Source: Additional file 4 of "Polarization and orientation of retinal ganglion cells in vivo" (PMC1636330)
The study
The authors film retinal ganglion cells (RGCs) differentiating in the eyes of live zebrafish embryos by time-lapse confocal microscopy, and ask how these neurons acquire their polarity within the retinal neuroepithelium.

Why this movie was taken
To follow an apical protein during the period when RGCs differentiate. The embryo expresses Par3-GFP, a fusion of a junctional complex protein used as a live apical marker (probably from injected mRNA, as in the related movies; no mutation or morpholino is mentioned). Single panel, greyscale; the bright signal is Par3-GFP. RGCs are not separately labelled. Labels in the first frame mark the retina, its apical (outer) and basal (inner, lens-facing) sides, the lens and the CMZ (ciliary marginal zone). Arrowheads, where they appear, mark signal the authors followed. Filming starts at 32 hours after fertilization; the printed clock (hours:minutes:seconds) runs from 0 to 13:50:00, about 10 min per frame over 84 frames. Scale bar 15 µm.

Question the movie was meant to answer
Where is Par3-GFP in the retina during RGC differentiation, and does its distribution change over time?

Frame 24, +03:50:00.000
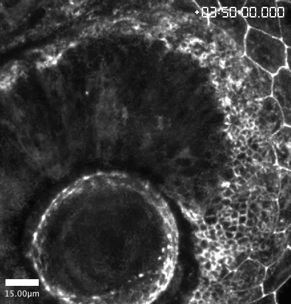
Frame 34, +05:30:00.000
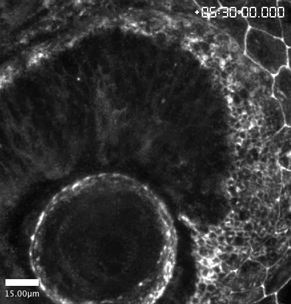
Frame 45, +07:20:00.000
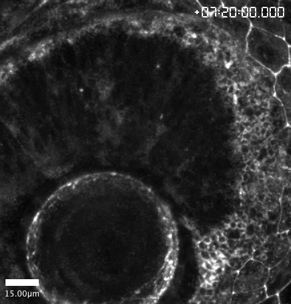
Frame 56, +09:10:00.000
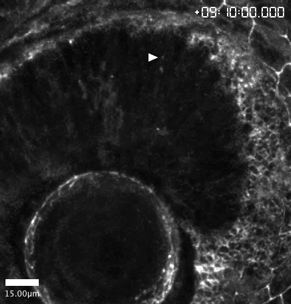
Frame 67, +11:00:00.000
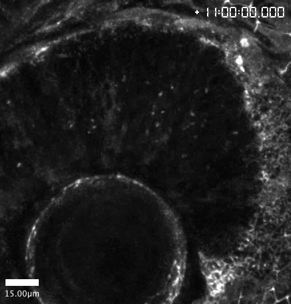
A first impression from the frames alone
Successive Par3-GFP puncta descend in one narrow radial lane for about five hours. Seen: the spots followed from 4:30, the one starting near the belt at 5:30, the arrowed one at 6:20 and the arrowed one at 9:00 all lie in nearly the same radial sector, by eye only about 5-10 µm wide. At 7:20 one spot sits above another in it. The rest of the sectioned retina has very few descending spots then. The notes treat them as independent. Inference: a local cluster or clone may release apical attachments one after another. Alternatively, one or a few processes may send repeated Par3 cargo basally. The second reading would weaken the view that each spot is one neuron's retracting tip.

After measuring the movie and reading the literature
Polarity dots descend one after another in one lane
In one living fish eye, four bright dots of a cell-polarity protein sank one after another through a narrow strip of retina over about five hours, most simply because neighbouring young neurons let go of the outer surface in turn, as the original paper already says for two of the four.

Which cell each dot belongs to cannot be tested in this movie: it has no membrane label, no lineage label and no known depth. What follows separates what is seen from what is inferred.

As young retinal ganglion cells leave the neuroepithelium they withdraw the process that held them to the outer surface. Par3-GFP marks that attachment, so a retracting tip should look like a dot sinking towards the lens. The first reader saw early dots sinking through one lane.

The lane is there. Between 4:30 and 9:30, four of five visible descents lie at 17-24° from the lens axis, travelling 17-35 µm. Planted dots are found equally well in every sector. Chance gives about 0.02, but 0.04-0.09 if one or two descents were missed, and the lane was chosen after looking, in one eye. Later descents appear across the retina without a significant outward spread.

The lane is two sub-lanes 3.4-8 µm apart. The first two dots follow the same line to within 0.2 µm, an hour apart; the two arrowed dots stay within about 2 µm. Local tissue drifts sideways in the opposite direction, so drift does not make the gap. This speaks against one process for all four but does not exclude a process that bends. The last dot appears above the third; whether it overtakes depends on linking, a tie by distance though favoured by steady speed.

Other movies help modestly. In one column of the centrosome movie, two to four dots stack among several cells. In one column of the double-labelled Par3 movie, a second cell stays attached and divides above a retracting cell. A later Par3 dot there lies in weak red signal, so it is not shown to be that cell's tip. The third dot's fall, rebound and plateau resemble measured retractions.

The source paper already has much of this. Figure 6a is a strip through this lane; its coloured dots are the third and fourth descents, 'from contiguous cells'. It does not mention the earlier pair or the early scarcity elsewhere.

I conclude that the observation is confirmed in one eye. Several neighbouring cells is likely (about 75%); a shared clone is only plausible (about 30%), by analogy with published lineages. Repeated cargo remains possible for the first pair (about 15%). Descents outside the displayed plane cannot be excluded. A membrane label with full-depth stacks would decide.

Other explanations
1. Repeated Par3 cargo in one process: about 15% for the A/B pair, about 5% for all four. For: A/B superimposed paths; apparently continuous column in early S5. Against: the gap between pairs, not due to sideways drift; the S5 column later resolves into separate cells; the paper finds granules at retracting tips. Not ruled out: a single process could bend or shift independently of surrounding tissue.

2. Early focus of the differentiation wave: about 30%, compatible with neighbouring cells. For: descents later appear across the arc, and a central-to-peripheral, nasal-to-temporal wave is published. Against: onset versus distance from the lane was not significant (rho 0.31, p = 0.11; later tracks alone rho 0.13, p = 0.52).

3. Optical plane: about 20% contribution. The slab may hold full radial paths only here; methods give 1 µm steps and projections unless stated, but this movie's displayed depth is unknown. Untestable.

4. Uneven mRNA expression: about 10%. Belt signal is broadly continuous and the lane is not the brightest streak; not measured.

5. Sensitivity bias: unlikely, by spike-in. Chance: p about 0.02, rising to 0.04-0.09 if one or two more descents were missed, with post hoc choice, so a real possibility.

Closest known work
Nearest: PMC1636330 (opened), the source. Figure 6a plots 2 of the 4 descents and assigns them to contiguous cells. Left as new: the A/B pair and the lane's angular clustering in one eye.

PMC4823885 (opened, passages): zebrafish RGC apical retraction with a cilium marker. Same retraction step; no successive release in one lane in the passages read.

PMC3485567 (opened, passages): zebrafish clones. RGCs tend to arise from one daughter while in 80% of cases the other divides again; also describes the spreading wave. A lineage route, but no apical detachment data in those passages.

PMC3773332 (opened, passages): Pard3-GFP as an apical marker in zebrafish; no descending puncta in the passages read.

PMC5653239, PMC7252506, PMC7892903 (search abstracts only): neuronal delamination in chick, mouse and cortex; general mechanism, no lanes.

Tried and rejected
Drift as cause of the gap between pairs: lane tissue moves the other way. Bleaching or uneven sensitivity: spike-in 93-97%. Near-duplicate frames: none flagged. Outward spread from the lane: not significant. D passing C as decisive evidence: withdrawn, linking is a tie on distance alone. S5 as a full repeat: withdrawn, the later dot is in weak red. Belt registration failed, probably because of the belt texture and overlaid arrowheads. Automatic linking split tracks, so A-D were hand-linked. First spike-in run crashed at the image edge and was repeated. A literature search for the Hedgehog wave gave nothing closer.

